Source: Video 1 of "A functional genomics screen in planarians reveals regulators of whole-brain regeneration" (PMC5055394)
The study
The authors feed planarian flatworms (Schmidtea mediterranea, asexual clonal line CIW4) double-stranded RNA to knock down genes one at a time, cut off their heads, and test which genes matter for regrowing the brain and recovering behaviour.

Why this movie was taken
It is the control for a companion movie of animals knocked down for soxB2-2, a transcription factor gene; the text cites the pair when discussing responses to vibrations in the surroundings. Control animals were fed double-stranded RNA matching GFP or a bacterial gene (ccdB), neither targeting a planarian gene. In the general protocol worms are fed three times over 10–11 days, cut in front of the pharynx 5 days later, and left to regenerate for 6 days (10 days for behavioural assays); the exact day of this movie is not stated. Several whole live animals are filmed in a single view, with no fluorescent marker; live imaging used a stereomicroscope. Animals were generally 2–5 mm long. Frame interval, scale and the timing of any vibration are not given.

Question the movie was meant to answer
How do control animals move and behave, and do they react to vibrations, if any are delivered?

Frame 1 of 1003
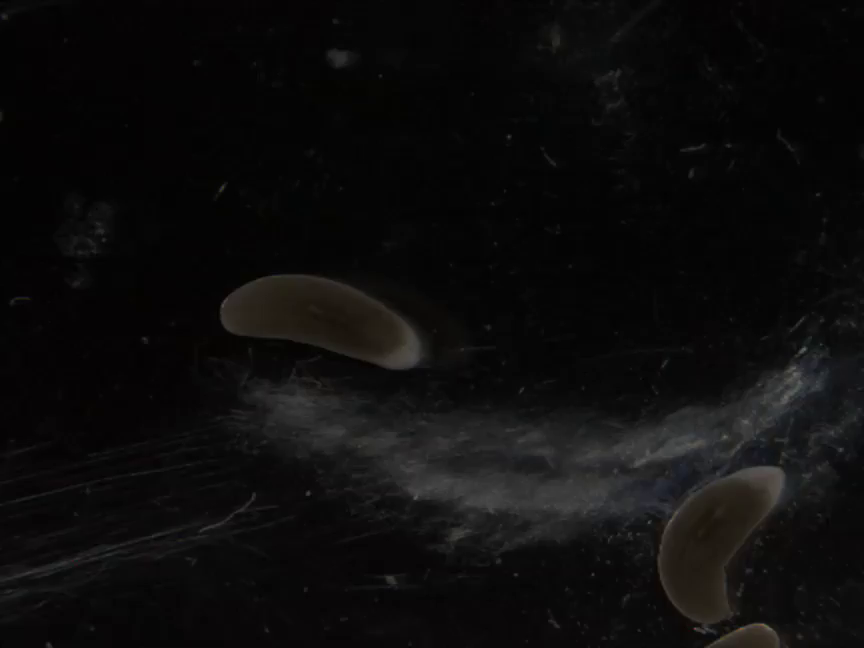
These are headless-cut planarians rebuilding their front ends, and each carries a pale, unpigmented cap at one end of a brown body. That cap is most likely the regenerated head, because new tissue made by the progeny of neoblasts (the dividing stem cells) lacks pigment at first, while the older body keeps its pigment cells. The faint elongated mark in mid-body of the two fully visible worms probably marks the pharynx, the feeding tube, which stayed behind the cut. Eyespots cannot be made out, so this frame does not tell us how mature the new head is.

Planarians normally glide on beating ventral cilia over secreted mucus, while body-wall muscle bends, shortens and steers them. The brain and paired ventral nerve cords coordinate that muscle and process sensory input. Because the control RNA targets no planarian gene, these animals should show what a normally regenerating nervous system can do, including any muscular response to vibration, against which soxB2-2 knockdown can be judged.

Two worms are curved, one more sharply, and a third is only partly in view. Their smooth, moderately extended outlines suggest they are not strongly contracted, but a single frame cannot distinguish a gliding turn from a resting bend.

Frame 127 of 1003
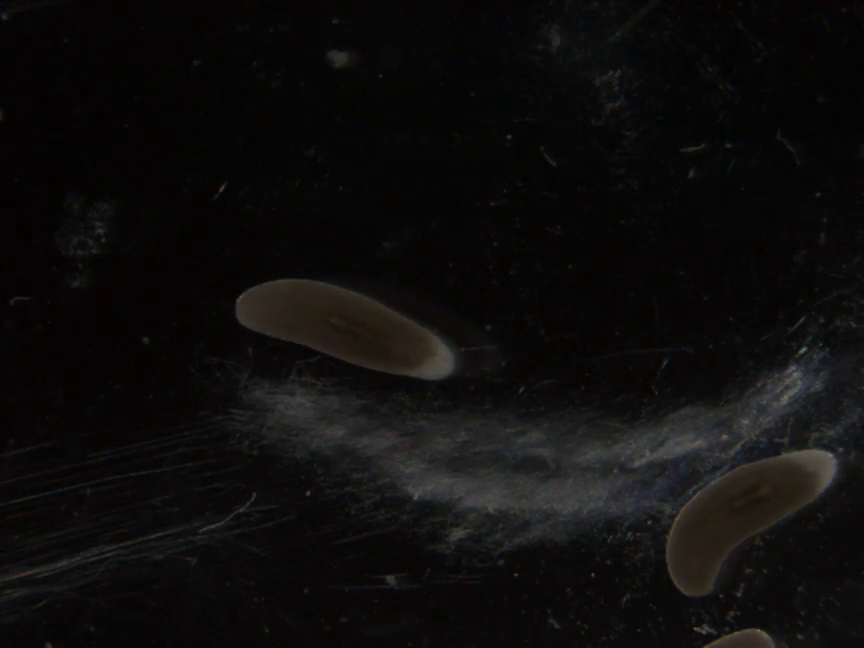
Both fully visible worms are now travelling with the pale cap in front while their bodies lengthen and straighten. This supports reading the cap as the regenerated head and shows that the bends in the first frame belonged to moving animals.

In each worm the head gains more ground than the tail, so part of the advance is extension. The more sharply curved animal opens its bend as its tail follows the body forward. Circular muscle probably narrows and lengthens the body, while longitudinal fibres on the inner side of the bend relax. The tails also advance, smoothly and with no visible travelling contraction waves, which fits gliding on ventral cilia better than muscular inching, although the cilia cannot be resolved here.

Neither worm shortens abruptly, so there is no sign yet of a startle-like contraction. Whether any vibration was delivered is unknown. Too little of the third worm is visible to judge its behaviour.

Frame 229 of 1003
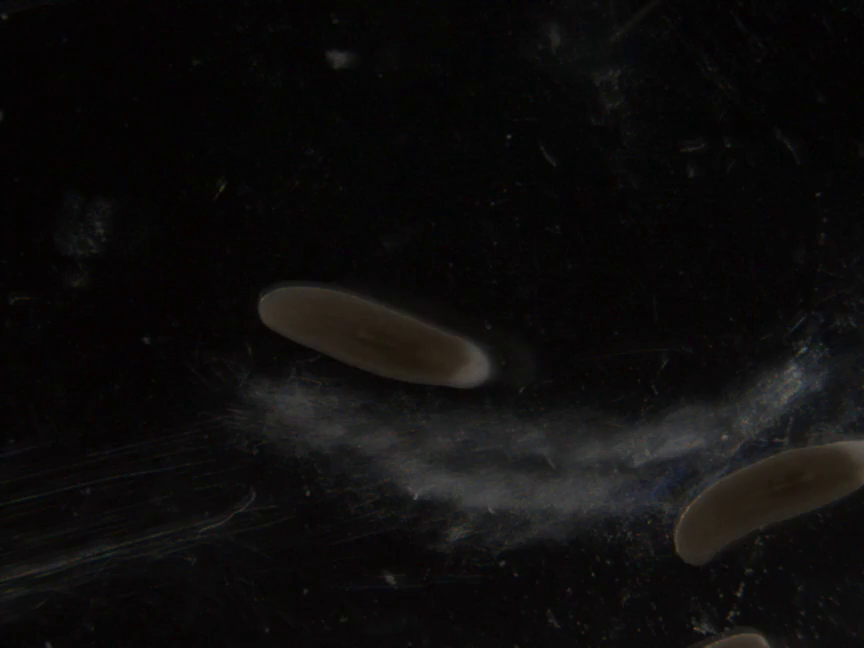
Both worms keep gliding head-first at a steady pace, which shows that the partly rebuilt animals can sustain directed locomotion. In the more centrally placed worm, tail, pharynx mark and head all advance, in increasing amounts from back to front. The whole body is therefore being carried forward while it also lengthens slightly and loses its gentle curve. Ventral cilia probably provide the steady thrust, with body-wall muscle adjusting length and shape.

The other worm's bend opens further as its tail follows the front, and its head tip has now left the view, so its full length can no longer be judged. Its smooth unbending suggests a gradual easing of longitudinal muscle on the inner side.

Neither worm shows an abrupt contraction. Fixed marks on the dish look blurred or doubled in the current frame, which could mean the dish was jolted or the focus changed; if a vibration has just begun, any muscular response has yet to appear.

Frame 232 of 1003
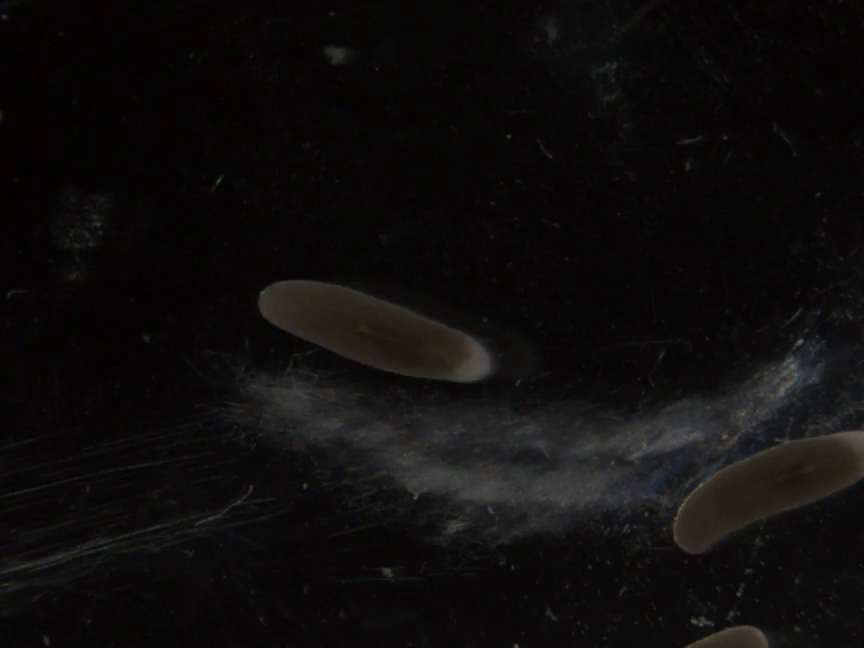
The worms are mostly being carried rather than moving themselves. Scratches and debris on the dish surface shift in the same direction as all three animals, and by a similar amount for the central worm. This supports the earlier suspicion that the dish was jolted, although whether this was the intended vibration stimulus remains unknown.

The central worm keeps essentially the same length, curve and smooth outline through the movement, so its longitudinal body-wall muscle has not contracted detectably. The worm near the edge of view moves somewhat farther than the nearby scratches, with its pharynx mark advancing headward, which probably reflects continued gliding added to the dish displacement.

A reflex would require mechanosensory neurons to detect the disturbance and signal through the nervous system to muscle. The absence of shortening over only three frames does not show that this pathway is failing, because the response may be delayed or the stimulus too weak.

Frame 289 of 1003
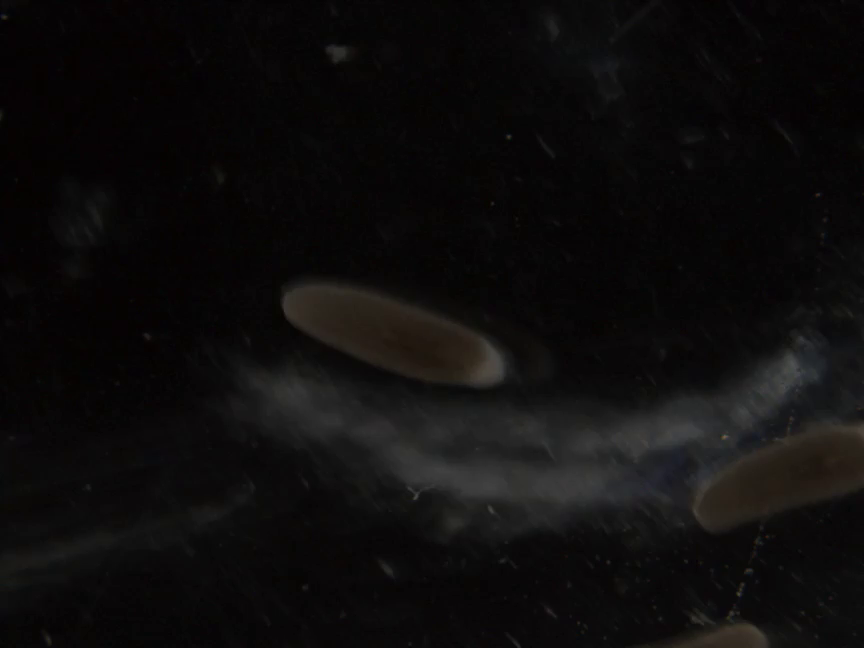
The central worm keeps gliding but now draws itself in slightly: its tail and pharynx mark move headward while its head gains less ground, so the body shortens by a few percent. This reverses its earlier lengthening. The marks on the dish end almost where they began, so this advance is its own rather than displacement of the dish. A mild rise in longitudinal muscle tone probably brings the rear closer to the head while ventral cilia continue to drive the animal.

The shortening builds gradually, without a sudden jerk or halt, so it could be routine length adjustment or a weak, slow reaction to the earlier jolt. The neighbouring worm's tail also keeps following its body forward, giving no sign of a shared arrest. More of the third worm comes into view, but its heading remains unclear.

The dish scratches blur again at the end, which could mark a second disturbance or a focus change; it comes too late to explain shortening already underway.

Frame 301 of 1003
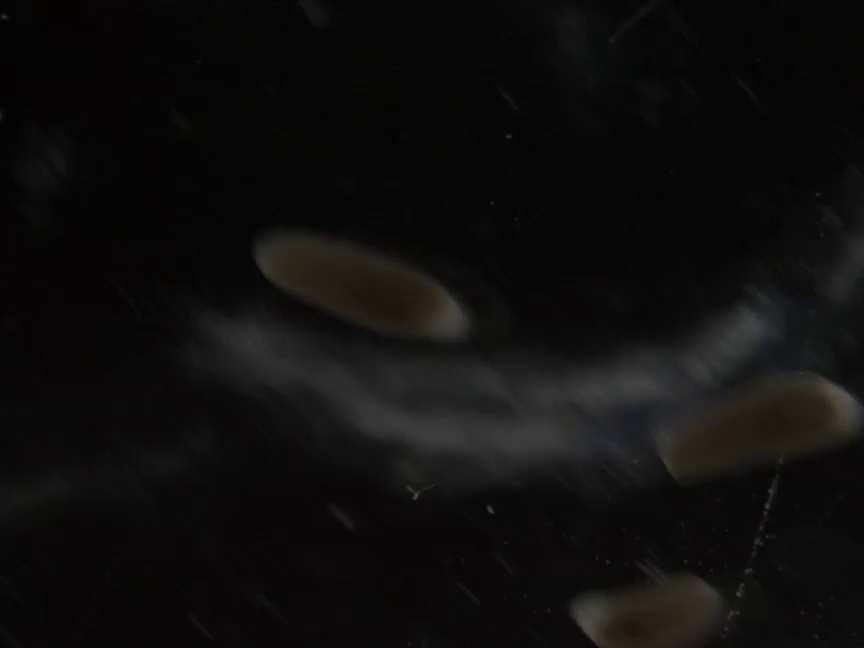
The dish is now being slid under the camera, and the worms are riding with it. Blurred surface scratches have become parallel streaks and shift with all three animals in the same direction in two successive steps, while marks at another depth stay sharp and fixed. That favours true motion over the focus change suggested earlier, though nothing proves it is the planned stimulus. Each camera image is held for about eight frames, so the stillness between steps is not a pause by the animals.

The central worm is carried partly backward without turning or visibly freeing itself from the surface. By the end it is several percent shorter and looks slightly stouter, continuing its earlier shortening. Longitudinal muscle is probably tightening as mechanosensory input reaches the nerve cords, but motion blur makes this tentative. The neighbour's front end returns to view as the dish shifts; its body looks short and broad. The squared tail is probably smear.

The third worm now shows a pale end, likely its regenerated head, facing roughly opposite to the others.

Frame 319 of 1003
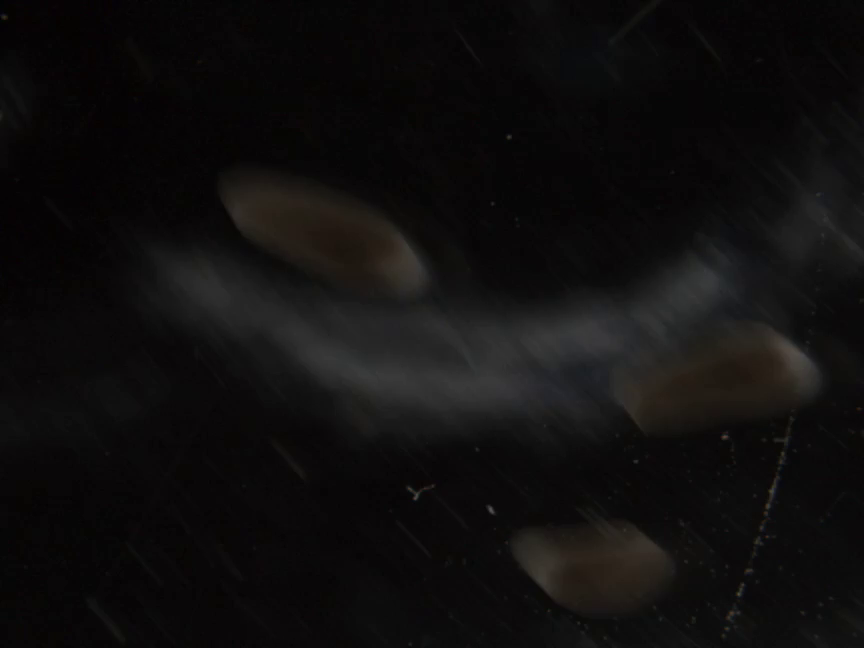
The sliding dish is still carrying the worms, yet all three probably keep gliding on it. The animals are displaced along with the dish scratches, again in the same direction, with the larger step coming last. Each worm's shift differs slightly from that of the scratches, and each difference points toward its own pale head, including the third worm heading the opposite way. A single displacement cannot produce opposing offsets, so ciliary propulsion and adhesion to the mucus probably continue, although smear limits the precision.

The third worm is now wholly in view and looks short and stout, which may mean its longitudinal muscle is contracted, but its earlier length is unknown. The central worm's outline stays about the same length. Because smear along the slide can only stretch an outline, this does not rule out further muscle shortening underneath. Its broader, softer outline, like the others' angular ends, follows the direction of smear. No arrest or turn is evident, but a brief or small contraction could be hidden by the blur.

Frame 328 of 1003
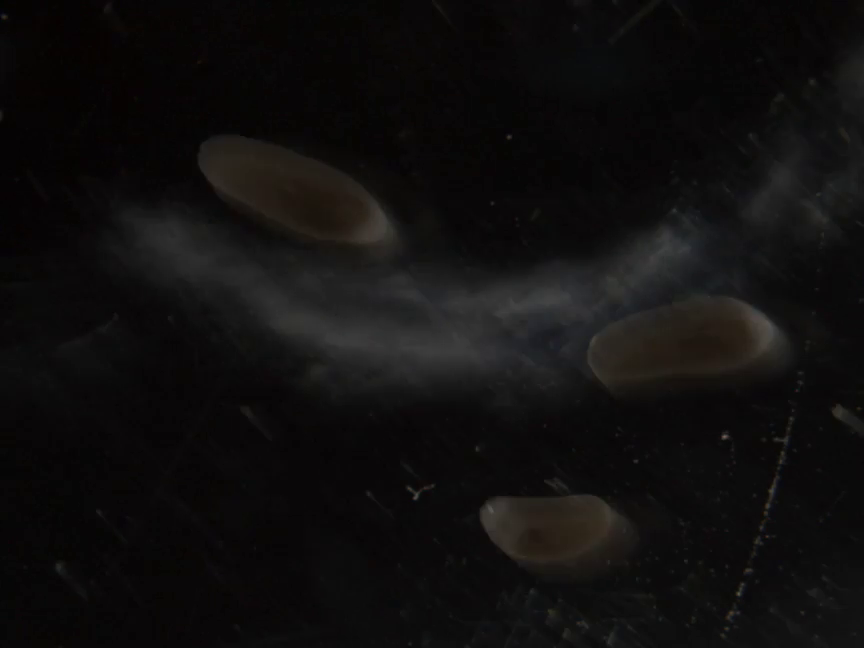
The worms are contracting while the dish carries them. All three are displaced together with the dish scratches in one step and then sit nearly still in a repeated image. None is thrown loose or turned, which fits a mucus hold on the surface.

The central worm is now roughly a tenth shorter than just before the slide began. Smear along its body could only make it look longer, so the shortening is real: longitudinal muscle has tightened at some point during the slide, though blur hides the exact moment. It adds to the slight shortening already under way before the slide. The third worm is also short, with one flank straight or slightly hollow and the other bulging, so its longitudinal muscle is probably shortened more on the straight flank. Outlines are now clearer, confirming that the angular ends were smear.

In other work, planarians shorten along the head-tail axis after their dish is tapped, including animals with regenerated heads (PMC11448475). A vibration response is therefore a good explanation, but no tap or calibrated stimulus can be seen here, and the dish movement itself may be the trigger. Gliding is hard to separate from dish motion in this interval.

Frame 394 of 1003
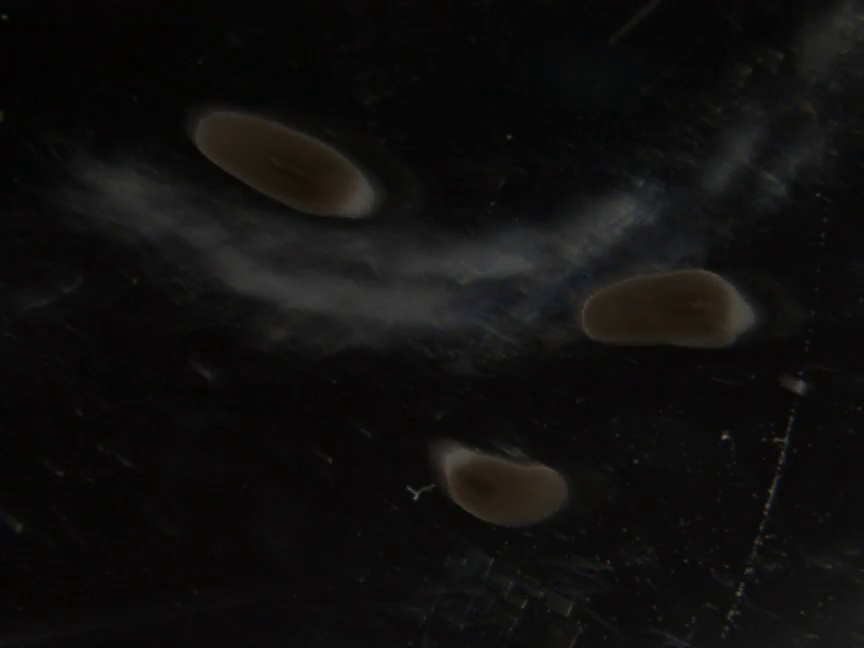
The worms keep tightening while they glide and push out their heads, as the dish moves in small steps. In sharp views the central worm and the neighbour each lose about another 5 percent of body length, so the contraction is still building slowly rather than being released. When surface debris barely shifts, the central worm still advances over the dish at about its earlier pace, which is good evidence that ciliary gliding continues in a contracted body. The neighbour's tail also creeps headward, and its pale head narrows into a cone in front of a still-stout trunk.

The third worm changes shape most: its head tapers and swings toward its hollow flank, while the dish scratches do not rotate. Circular muscle at the front probably squeezes the head outward as longitudinal muscle on that flank bends it. The tip repeatedly blurs more than the trunk, perhaps because it lifts or sweeps, as planarians do when probing their surroundings.

The extended heads are therefore local movements, not re-extension of the whole animal. Slow shared shortening with uninterrupted gliding fits a graded rise in longitudinal muscle tone, not a startle that stops the worm.

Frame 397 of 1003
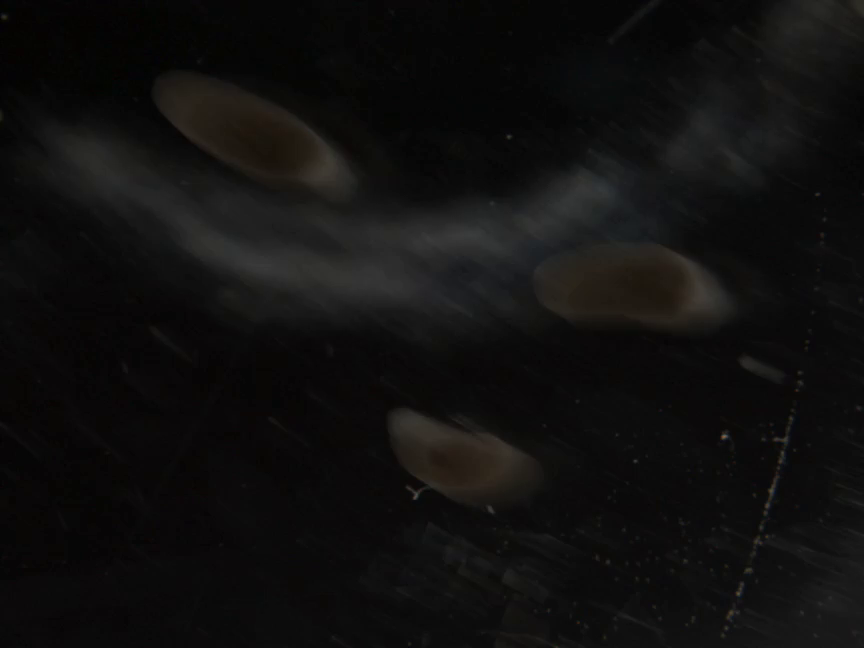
The worms are again being carried by the dish, and nothing here shows a muscular reaction to it. All three shift once, together and in nearly the same direction and distance as the surface scratches, while keeping their orientation. This fits continued attachment through mucus, but the blur hides any simultaneous ciliary gliding.

The third worm's head looks broader and blunter and its hollow flank straighter, as if the probing tip had been withdrawn. However, the motion smear runs almost along its body, so I cannot tell a real relaxation of the bending muscle from blur. The wider pale ends of all three animals likewise come from smear beyond the dark trunk, not from a larger regenerated head.

The smear then persists unchanged although nothing moves, as expected when one camera image is repeated. The delay of any reflex cannot be timed more finely than the step from one image to the next.

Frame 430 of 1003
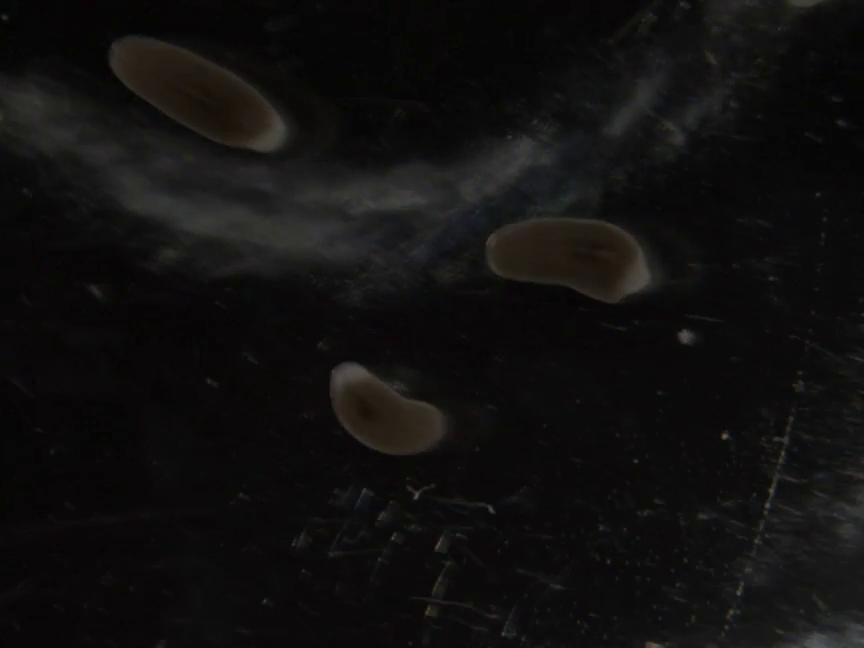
The worms are bending their bodies while the moving dish carries all three along, so muscular steering continues during the disturbance. In the sharper views, the neighbour's front progressively turns sideways and the flank on the inside of the turn becomes hollow, while its overall length hardly changes. Longitudinal muscle on that flank is probably shortening more than on the other, with nerve-cord input directing it locally rather than contracting the whole body.

The third worm ends more deeply curved, and its tapered head becomes rounder and blunter as the notch in its hollow flank deepens. It probably combines stronger one-sided contraction with partial withdrawal of the head. The bend is already plain when blur first eases, so the straightening in the previous note was probably smear.

The central worm keeps its length and outline, so the animals show no synchronous contraction. The bends could be exploratory turning or an uneven reaction to vibration; their coincidence with shaking does not establish a cause.

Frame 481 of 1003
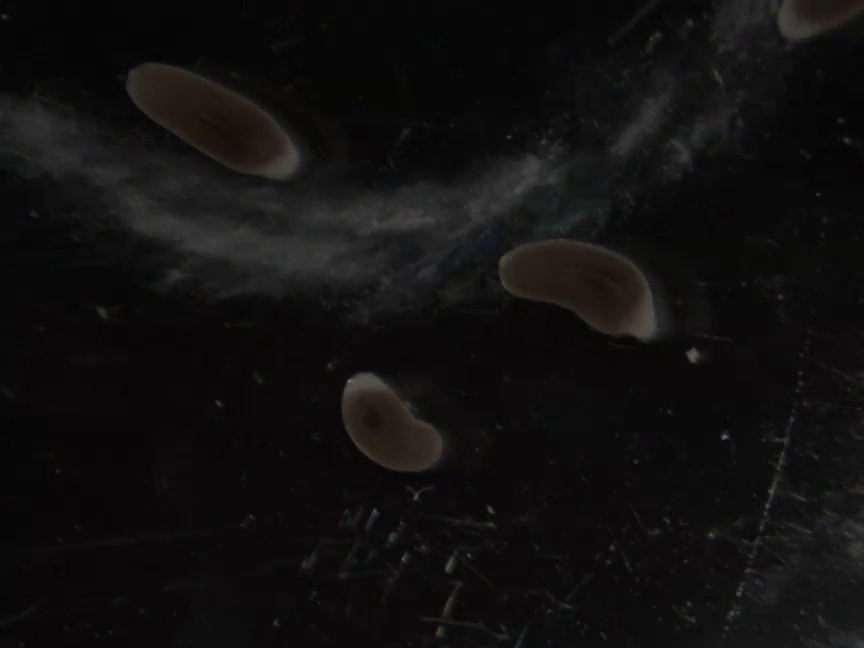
The worms are steering and gliding again, each at its own pace, while the dish now drifts gently back the other way. The neighbour continues the turn it had begun: relative to nearby debris its pale head swings farther and pushes out to a narrow point while its tail creeps only slightly forward, so the body arcs progressively. Longitudinal muscle on the hollow flank is probably shortening steadily, as circular muscle at the front squeezes the head outward.

The third worm pivots toward its hollow flank: its head edges forward and its tail swings the opposite way, while the body stays short and the notch becomes no deeper. The central worm advances head and tail slightly beyond the dish's shift and shortens by a few percent at most, consistent with ciliary propulsion. It is now about a fifth shorter than before the dish was slid, so its longitudinal muscle stays contracted. A fourth animal enters faster than the drift alone explains, but too little shows to identify its leading end.

The turning is gradual and unsynchronised and looks exploratory. It sits on top of a shared compact posture, which fits a maintained response to the earlier movement rather than a brief startle.

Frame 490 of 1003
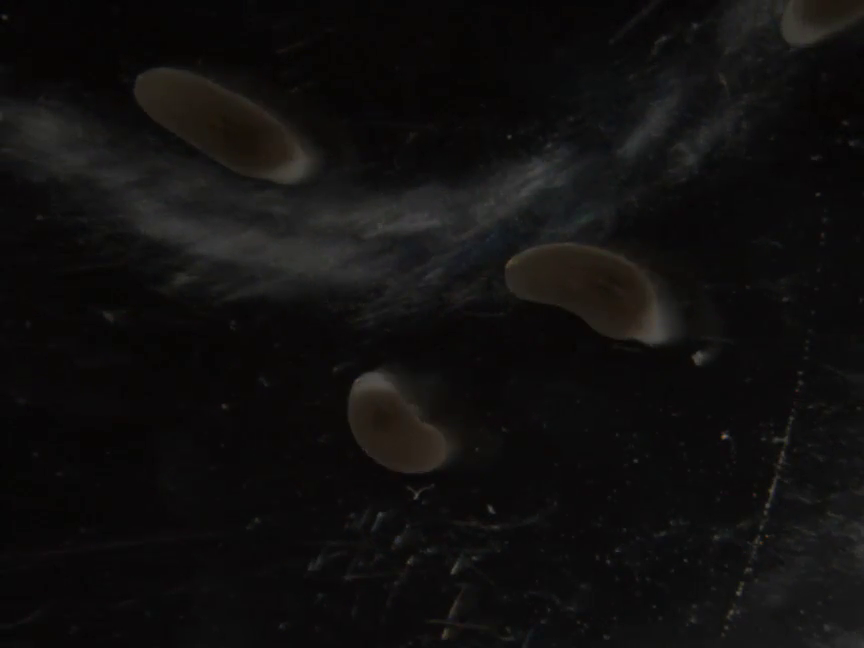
The dish carries the worms through one more small step, and no worm shows a clear muscular response to it. All four animals shift together early in the interval, by about as much as the nearby dish debris, and keep their orientation, which fits continued attachment through mucus. The image then barely changes, so repeated camera images probably hide any gliding, and this stillness should not be read as the worms stopping.

The neighbour holds its arc and the central worm its length, so longitudinal muscle tone has not changed detectably in either. The third worm's notch looks sharper and its head fuzzier, but both changes appear with the displacement and go no further, so smear is likelier than a fresh one-sided contraction. The wider, hazy pale heads have the same explanation.

The fourth worm now moves no farther than the others, so its faster entry does not continue here, and its leading end remains uncertain. So short a step cannot rule out a delayed or weak vibration response.

